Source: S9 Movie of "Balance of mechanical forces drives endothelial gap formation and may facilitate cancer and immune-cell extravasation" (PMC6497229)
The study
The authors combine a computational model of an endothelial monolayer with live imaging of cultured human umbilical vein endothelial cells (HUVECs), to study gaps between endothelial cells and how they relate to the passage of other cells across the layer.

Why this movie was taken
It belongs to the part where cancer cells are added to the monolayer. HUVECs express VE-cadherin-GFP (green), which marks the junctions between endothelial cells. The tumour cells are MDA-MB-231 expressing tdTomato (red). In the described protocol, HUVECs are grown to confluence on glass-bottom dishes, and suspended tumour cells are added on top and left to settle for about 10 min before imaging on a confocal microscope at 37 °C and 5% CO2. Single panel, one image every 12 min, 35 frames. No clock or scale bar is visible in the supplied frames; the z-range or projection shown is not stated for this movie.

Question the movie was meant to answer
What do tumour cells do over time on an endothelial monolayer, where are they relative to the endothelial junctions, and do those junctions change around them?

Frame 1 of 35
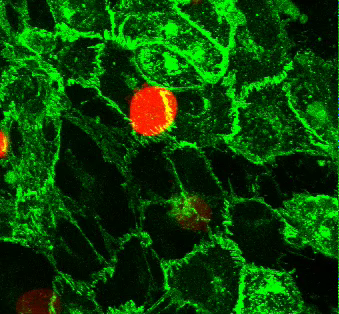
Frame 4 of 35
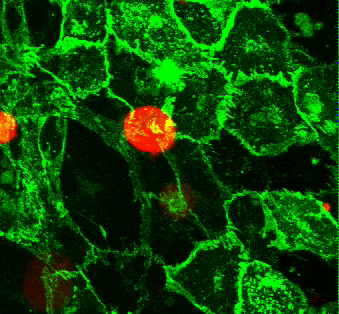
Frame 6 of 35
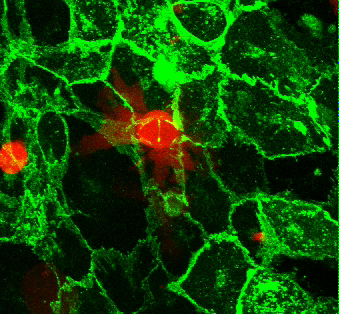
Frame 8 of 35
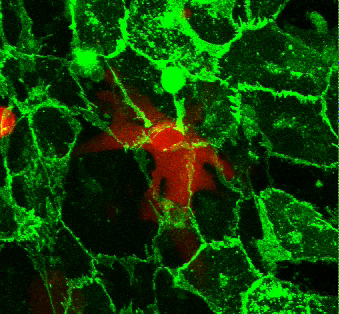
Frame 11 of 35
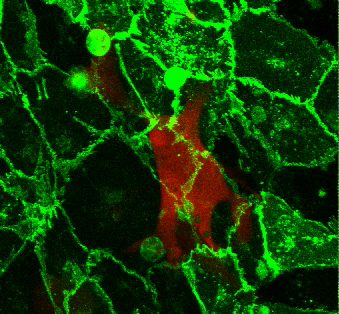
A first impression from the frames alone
Lens-shaped VE-cadherin rim, bridged by one straight strand, closes over the shrinking tumour body. Frames 5-8 show two VE-cadherin arcs meeting at corners beside the round tdTomato body, with a straight line joining them across the middle. The arcs close in as the body empties into lobes, and the line is lost by about frame 9. Inference: the arcs may be the lips of a transmigration opening and the strand a last junctional bridge or membrane tether across it. A border draped over the cell, or a fold in it, could look the same. A bridged, two-lobed opening would differ from a simple round pore and could affect how fast it reseals.

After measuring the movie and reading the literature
A thread spans a tumour cell's exit hole
In the one crossing filmed, a breast cancer cell passing between blood-vessel lining cells is framed by two arcs of the border marker, and in one image a single thin thread of that marker runs across the cell between them before breaking.

A tumour cell leaving a vessel must part the borders between lining cells. This movie has one crossing that can be followed, so everything here concerns one cell. Whether the arcs surround a real hole, at what height, and whether the strand is under tension cannot be tested without z-sections or faster imaging.

What is seen: in frames 5-9, two VE-cadherin arcs lie above and below the bright round body of an MDA-MB-231 cell whose red lobes are spreading. The upper arc is nearly complete; the lower is two pieces with a gap. The red body falls from 1438 to 328 px between frames 5 and 10. My first lens areas fell too, but they were measured inside the red body and so were not independent. In green alone the lens narrows from 41 to 27 px over four usable frames, while its area does not fall steadily and two frames cannot be measured. "Closes over" is therefore only partly shown.

The strand is real and brief. It is complete in one frame, frame 6: about 24 px long, 2 px wide, straight to 0.23 px rms, at 89 grey levels against 25 +/- 6 beside it. A streak precedes it in frame 5, and a stump and a dot follow in frame 7. It moves with the body, so it is not a fixed detector fault. A single isolated spot is found over the tumour cell in five frames between 7 and 13; that it is one object through the 14-px jump at frames 10-11 is inferred.

The order suggests an origin: hook at the corner in frame 3, separate bright piece in frame 4, streak, strand, dot. A torn-corner remnant drawn across and broken is the simplest account. Against it, the thresholded intensity of these pieces falls from 17290 to 1540, so continuity is not proved. A tether held by one lip and the tumour cell fits equally well. A draped border or a dim endothelial cell remains possible. Nothing bears on resealing or a two-lobed pore.

The paper states that this cell crosses at a tricellular junction and that the gap re-seals; its only figure of the experiment counts locations. Hamilla and colleagues, with the same cell types and marker, reported one or two small holes merging into a void. What is left as new is one late strand and its dot. Strands also occur in S2 without tumour cells. This is a modest new case of junction tearing, not a mechanism.

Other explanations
1. Ordinary border or fold wholly above or below the tumour cell: about 20%. For: thin borders are common in the movie and height is unknown. Against: it grows from a streak, has bright ends, breaks within one interval and does not continue past the arcs.
2. The dark lens is an endothelial cell with little VE-cadherin-GFP: about 12%. For: mosaic expression, S7 Fig; dim lower neighbour; green-only lens leaks into it at frame 8. Against: width falls as the red body narrows.
3. Tether held by one lip and the tumour cell, not joining two lips: not separable from a two-lip bridge here; both are included in the 55%. The strand ends in the gap of the lower arc, so the far attachment is unseen.
4. Scan or codec fault: <3%. Moves with the body, ends near the lips, has intermediate states.
5. A two-lobed pore that alters resealing: no evidence; red is continuous under the strand and resealing was not compared with any other event.

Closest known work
Nearest: PMC4183660 (opened; figures not seen). Same cell types and marker: a hole of about 2 um2 forms in the junction below the MDA-MB-231 cell, sometimes a second, then one void of about 33 um2. Two holes imply junction left between them. Left as new here: one late frame with a single stretched strand over an emptying tumour body, its loss by the next frame and a lasting dot.
PMC12454053 (opened by keyword): neutrophil gaps with VE-cadherin pushed aside, then sealed by lamellipodia; no strand in passages read.
PMC8199973 (opened by keyword): breast cancer cells form VE-cadherin contacts or displace endothelial cells; no strand in passages read.
PMC10238207 (opened by keyword): tumour cells widen endothelial gaps; no strand in passages read.
PMC8437435 (opened by keyword): junctional membrane protrusions as neutrophil exit sites; different structure.
PMC3946293 (abstract only): VE-cadherin transfer between endothelial cells; a lead for the dot.

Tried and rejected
Lens area inside a red mask: rejected as independent evidence that rim and body shrink together; replaced by the green-only measurement, which fails at frames 5 and 8 and supports width only. Body thresholds of 0.72 and 0.75 leaked into the flattened cell at frames 10, 12 and 8. Thin-line search over 35 frames: only the frame-6 strand lies over red >200, but it also missed the broken frame-7 strand, and it flags many ordinary borders over dark cells. The second bright tumour cell leaves the field at the left before any comparable crossing. No scale is supplied, so no physical sizes.

